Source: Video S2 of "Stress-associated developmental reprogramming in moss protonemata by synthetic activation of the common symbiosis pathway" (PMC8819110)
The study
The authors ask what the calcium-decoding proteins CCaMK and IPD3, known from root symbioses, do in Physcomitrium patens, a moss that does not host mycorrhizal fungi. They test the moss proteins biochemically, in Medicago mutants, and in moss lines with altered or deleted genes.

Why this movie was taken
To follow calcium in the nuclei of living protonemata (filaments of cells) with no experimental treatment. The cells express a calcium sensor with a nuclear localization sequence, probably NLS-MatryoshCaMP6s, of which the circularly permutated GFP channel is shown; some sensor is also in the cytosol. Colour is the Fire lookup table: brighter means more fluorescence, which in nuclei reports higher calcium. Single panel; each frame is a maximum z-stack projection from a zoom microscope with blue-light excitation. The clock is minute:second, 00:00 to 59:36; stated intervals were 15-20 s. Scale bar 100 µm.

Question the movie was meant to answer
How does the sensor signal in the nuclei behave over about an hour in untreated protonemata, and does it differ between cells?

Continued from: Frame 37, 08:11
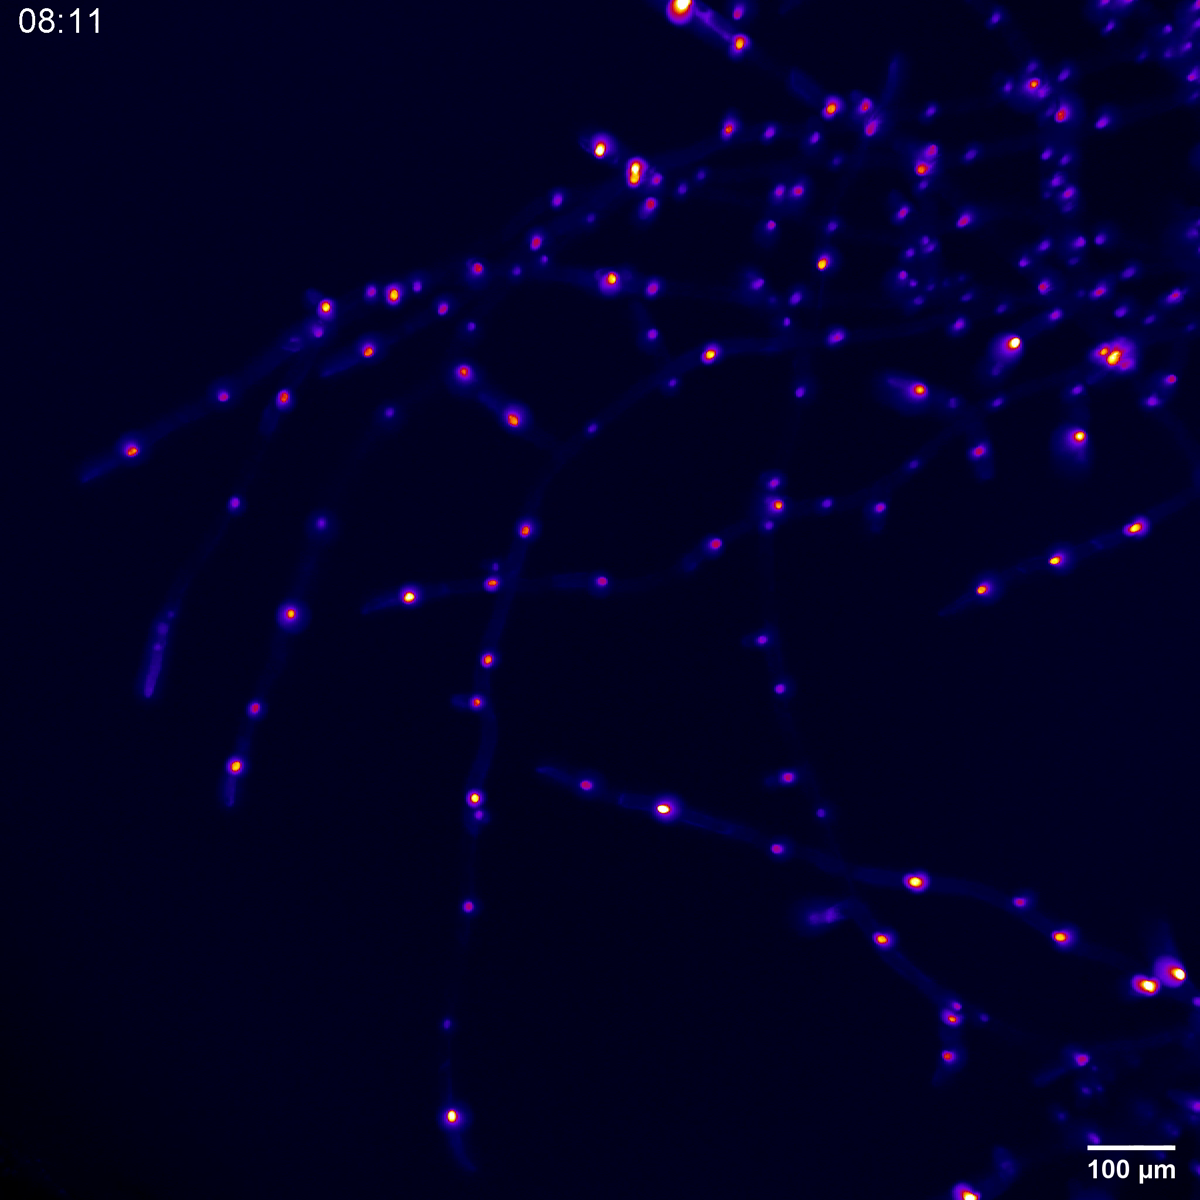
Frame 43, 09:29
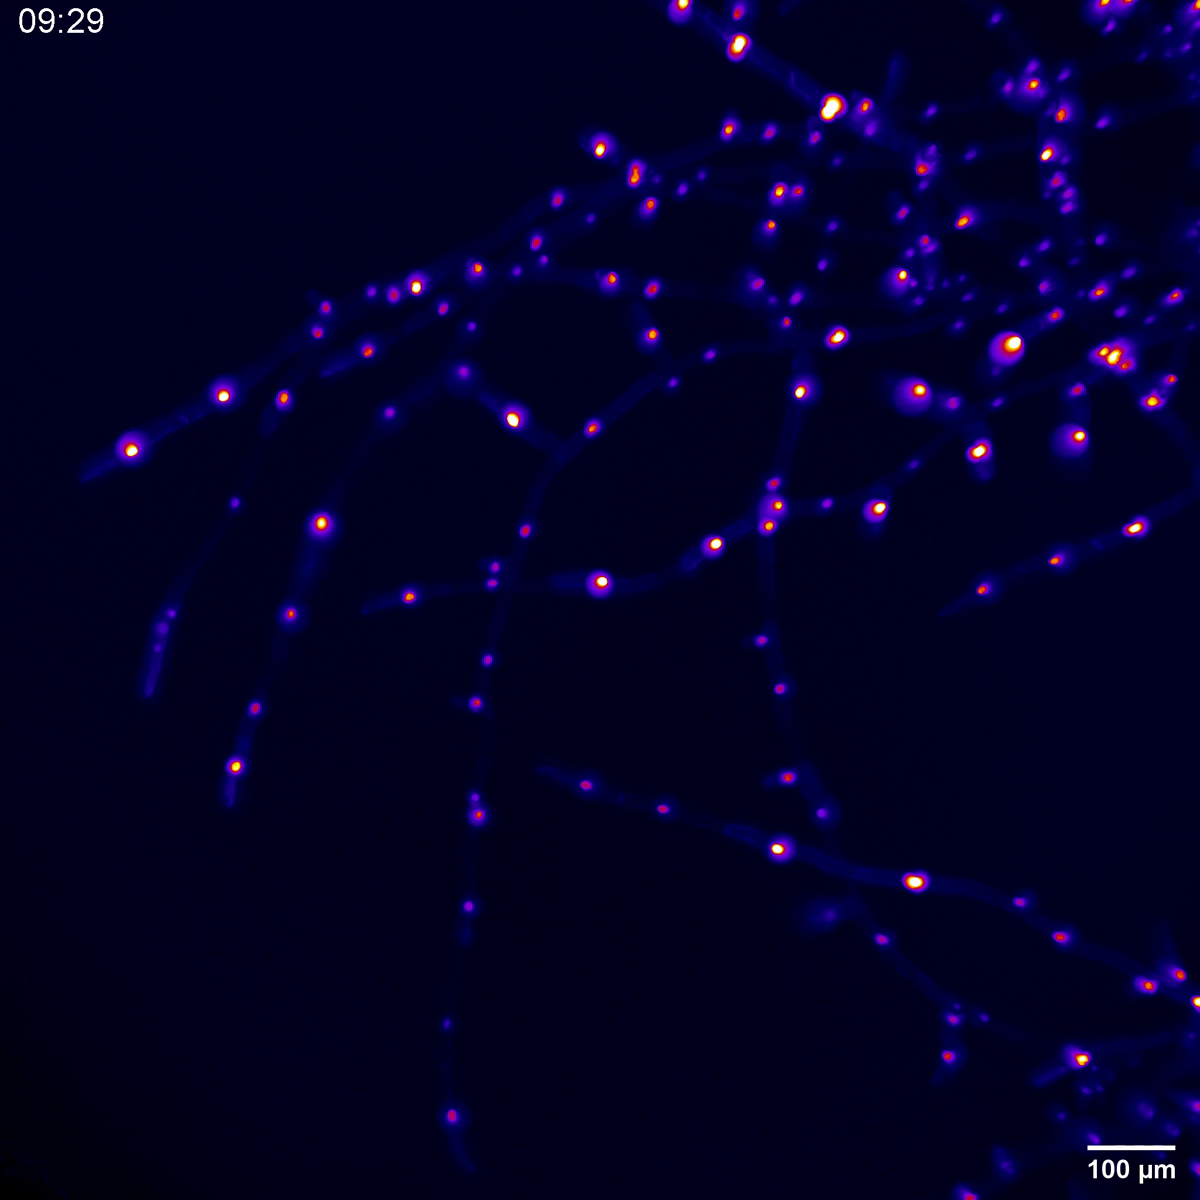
Calcium transients keep passing between neighbouring cells, and in several filaments the order now looks like a relay. In the leftmost filament, a nucleus behind the tip rises by 08:50, then the apical nucleus brightens strongly by 09:29 as one further back dims. In the second filament over from it, a cell further from the tip surges as its tipward neighbour fades, so direction is not fixed. A messenger crossing plasmodesmata could explain this, but staggered independent timing could too.

At the network's edge, a branch-point nucleus peaks around 08:50, and cells on the connected filaments brighten over the next 20–40 seconds. Nearby rounded cells light up broadly around their nuclei, so calcium probably rises in cytosol as well.

The cell skipped earlier on the lower filament now fires as one neighbour falls, so it was delayed rather than unresponsive. The long filament's apical nucleus finally dims, which suggests a prolonged transient. The dividing apical cell keeps low calcium, and its probable daughter nuclei stand about 43 µm apart.

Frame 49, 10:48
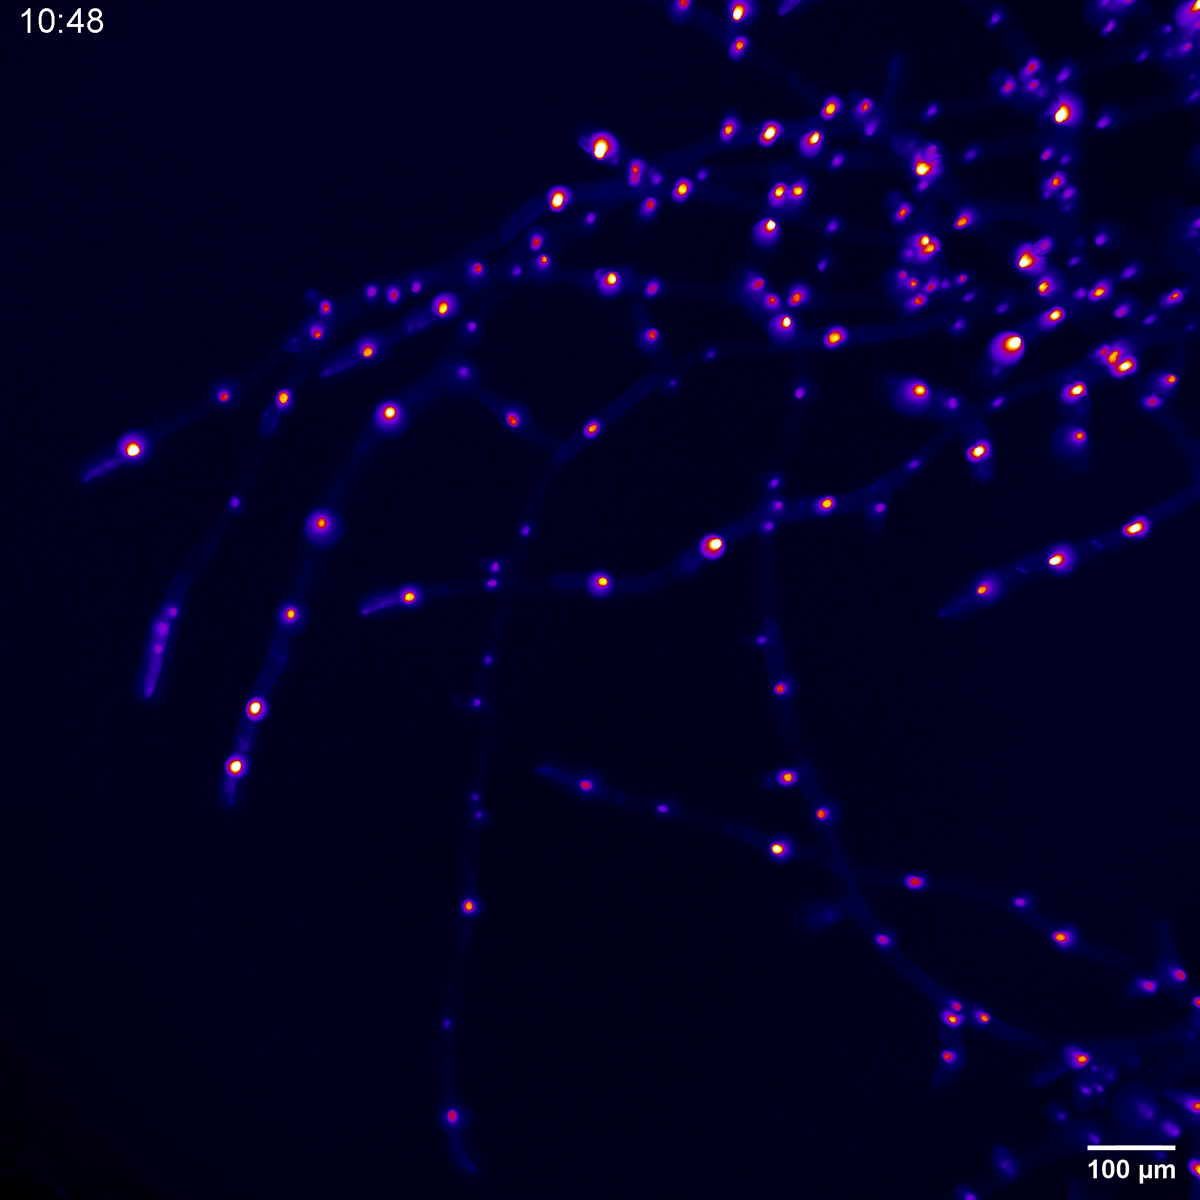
Calcium transients keep shifting between neighbouring cells, with rapid clearance in some and sustained elevation in others. In the dense network, a very bright nucleus falls from about 10:09 as two nearby nuclei brighten. Below them, one nucleus loses most of its signal by 10:28 while the next toward the network rises. In the long descending filament, the signal drops in one cell and rises in its tipward neighbour by 10:09, but the next cell stays dim. A diffusible messenger or calcium-triggered release could link such pairs, though independent timing remains possible.

The outer filament beside the dividing cell fits a simple one-way wave poorly: the cell behind its apex and another nearer the network brighten during the same period, while the apical nucleus stays bright. In the leftmost apical cell, nuclear signal persists and the cytosol brightens toward the tip, suggesting a cell-wide rise.

The dividing cell also brightens along its length, probably because calcium is rising throughout. Its two compact outer spots share that rise and continue to part, now about 46 µm, so their separation, rather than their brightness, marks them as daughter nuclei.

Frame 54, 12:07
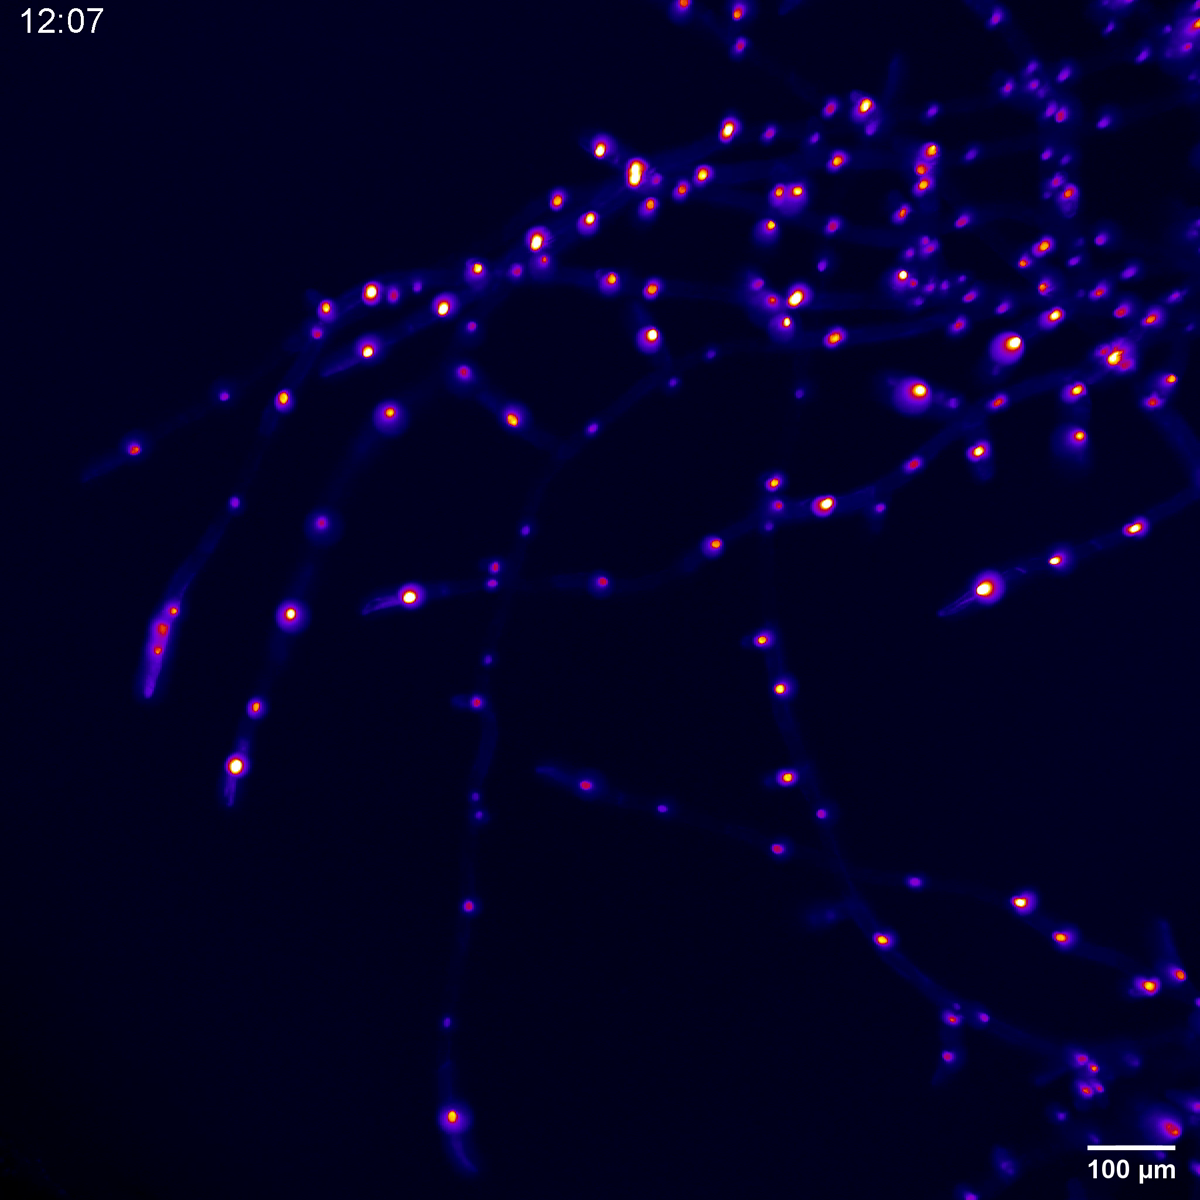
Calcium transients spread along several filaments, and some cells fire again. On the outer filament beside the dividing cell, a middle nucleus fades while its network-side neighbour stays at its peak until about 11:27; the next cell toward the network begins to rise by 12:07. The lower filament also fires away from its apex, as two nuclei dim before one farther back surges. On the network's outer edge, activation probably runs the other way, starting by 11:27 and reaching cells nearer the tips by 12:07. A signal passing through plasmodesmata would fit, with its direction set by which cell fires first, but overlapping filaments make some connections uncertain.

The apical cell of the short filament near the network surges again by 11:27, with cytosol bright to its tip. The long filament's apical nucleus also rises again, so cells can recover and repeat. The leftmost apical cell instead clears its calcium steadily.

In the dividing cell, calcium rises throughout by 12:07, and both outer spots stand out sharply against brighter cytosol, about 50 µm apart. Such compact, separating spots indicate two daughter nuclei that have regained sensor, while the patch between them stays broad and in place, as cytoplasm at a new division plane might.

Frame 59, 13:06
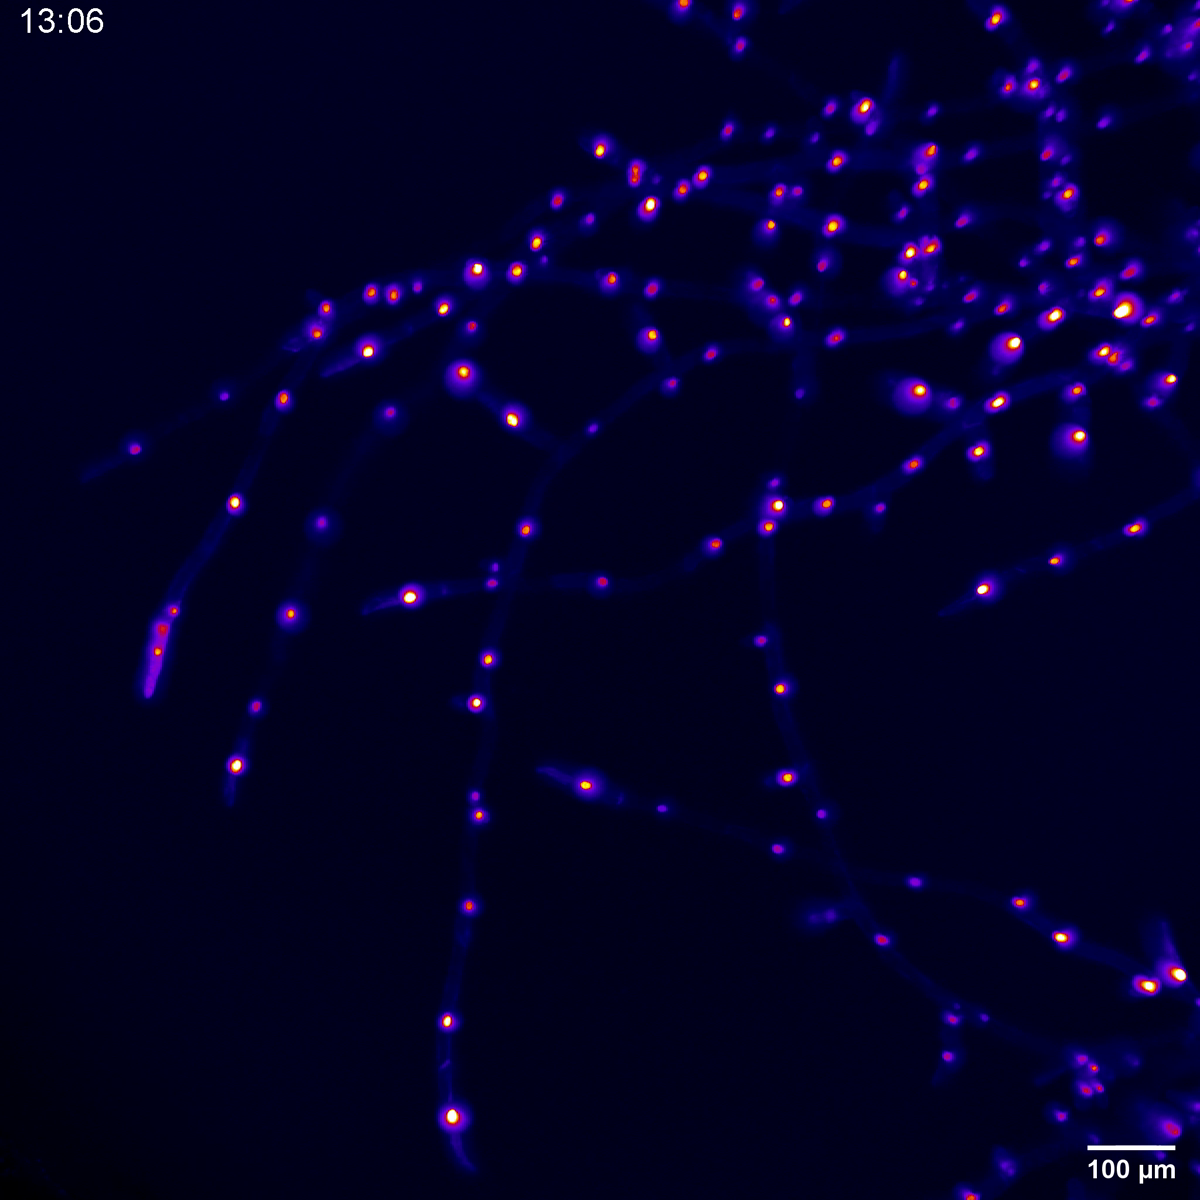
Calcium now rises through most of the long descending filament within a minute, from more than one starting place. Its apical nucleus brightens further by 12:26 and the next cell back fires by 12:46. Separately, a mid-filament nucleus beside a side branch lights up by 12:26, and cells on both sides follow, the network-side one first. Two-way spread from a local start suits a signal relayed through plasmodesmata better than a directional cue, but independent timing could still contribute.

The relay toward the network also appears to continue: in the outer filament beside the dividing cell, a fading cell is followed by its network-side neighbour, which surges by 12:46 with a cytosolic halo. Along the network's outer edge, the brightest nuclei fall as neighbours rise.

Clearance can be quick: the apical cell of the short filament near the network loses most of its cytosolic glow by 12:26. In the lower filament, the apical cell rises while the three cells behind it stay dim, yet cells at its network end surge, so it is active at two separate ends. In the dividing cell, cytosolic calcium stays high toward the tip and both daughter nuclei remain bright, about 51 µm apart.

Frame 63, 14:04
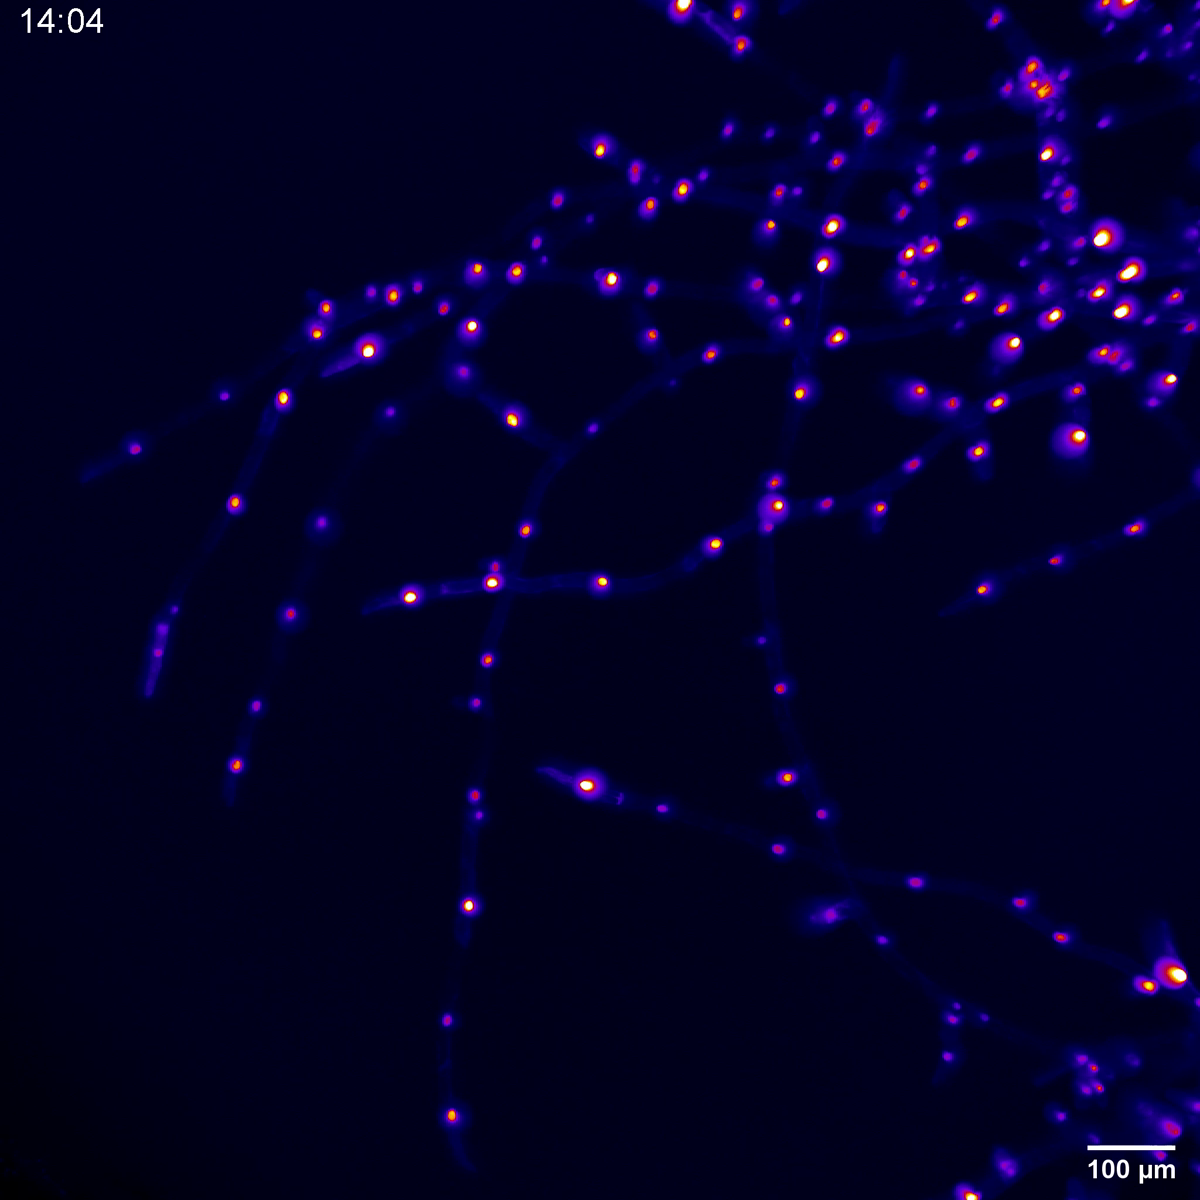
Calcium relays keep running while cells behind them recover. In a filament running down through the network, one nucleus rises by 13:25, its outward neighbour by 13:45, and the next begins by 14:04, about one cell per 20 seconds. A nucleus on the other side also brightens, so spread is probably two-way. This stepwise delay suits a messenger crossing plasmodesmata or calcium release regenerated in each cell, though spacing is close to the sampling limit.

In the long descending filament, the apical nucleus and the one behind it fade as the third surges by 13:45, extending the earlier tip-to-network order. In the outer filament crossing it, a branch-point cell near the network fires first, then three cells toward the apex brighten within about 20 seconds of one another, so their own order is unclear. The network-directed relay beside the dividing cell also advances: its haloed cell dims as the next nucleus lights up.

Deeper in the network, two adjacent nuclei surge together with cytosolic glow. The dividing cell dims throughout, but its two daughter nuclei stay compact and keep moving apart, to about 54 µm, so they remain recognisable as calcium is cleared.

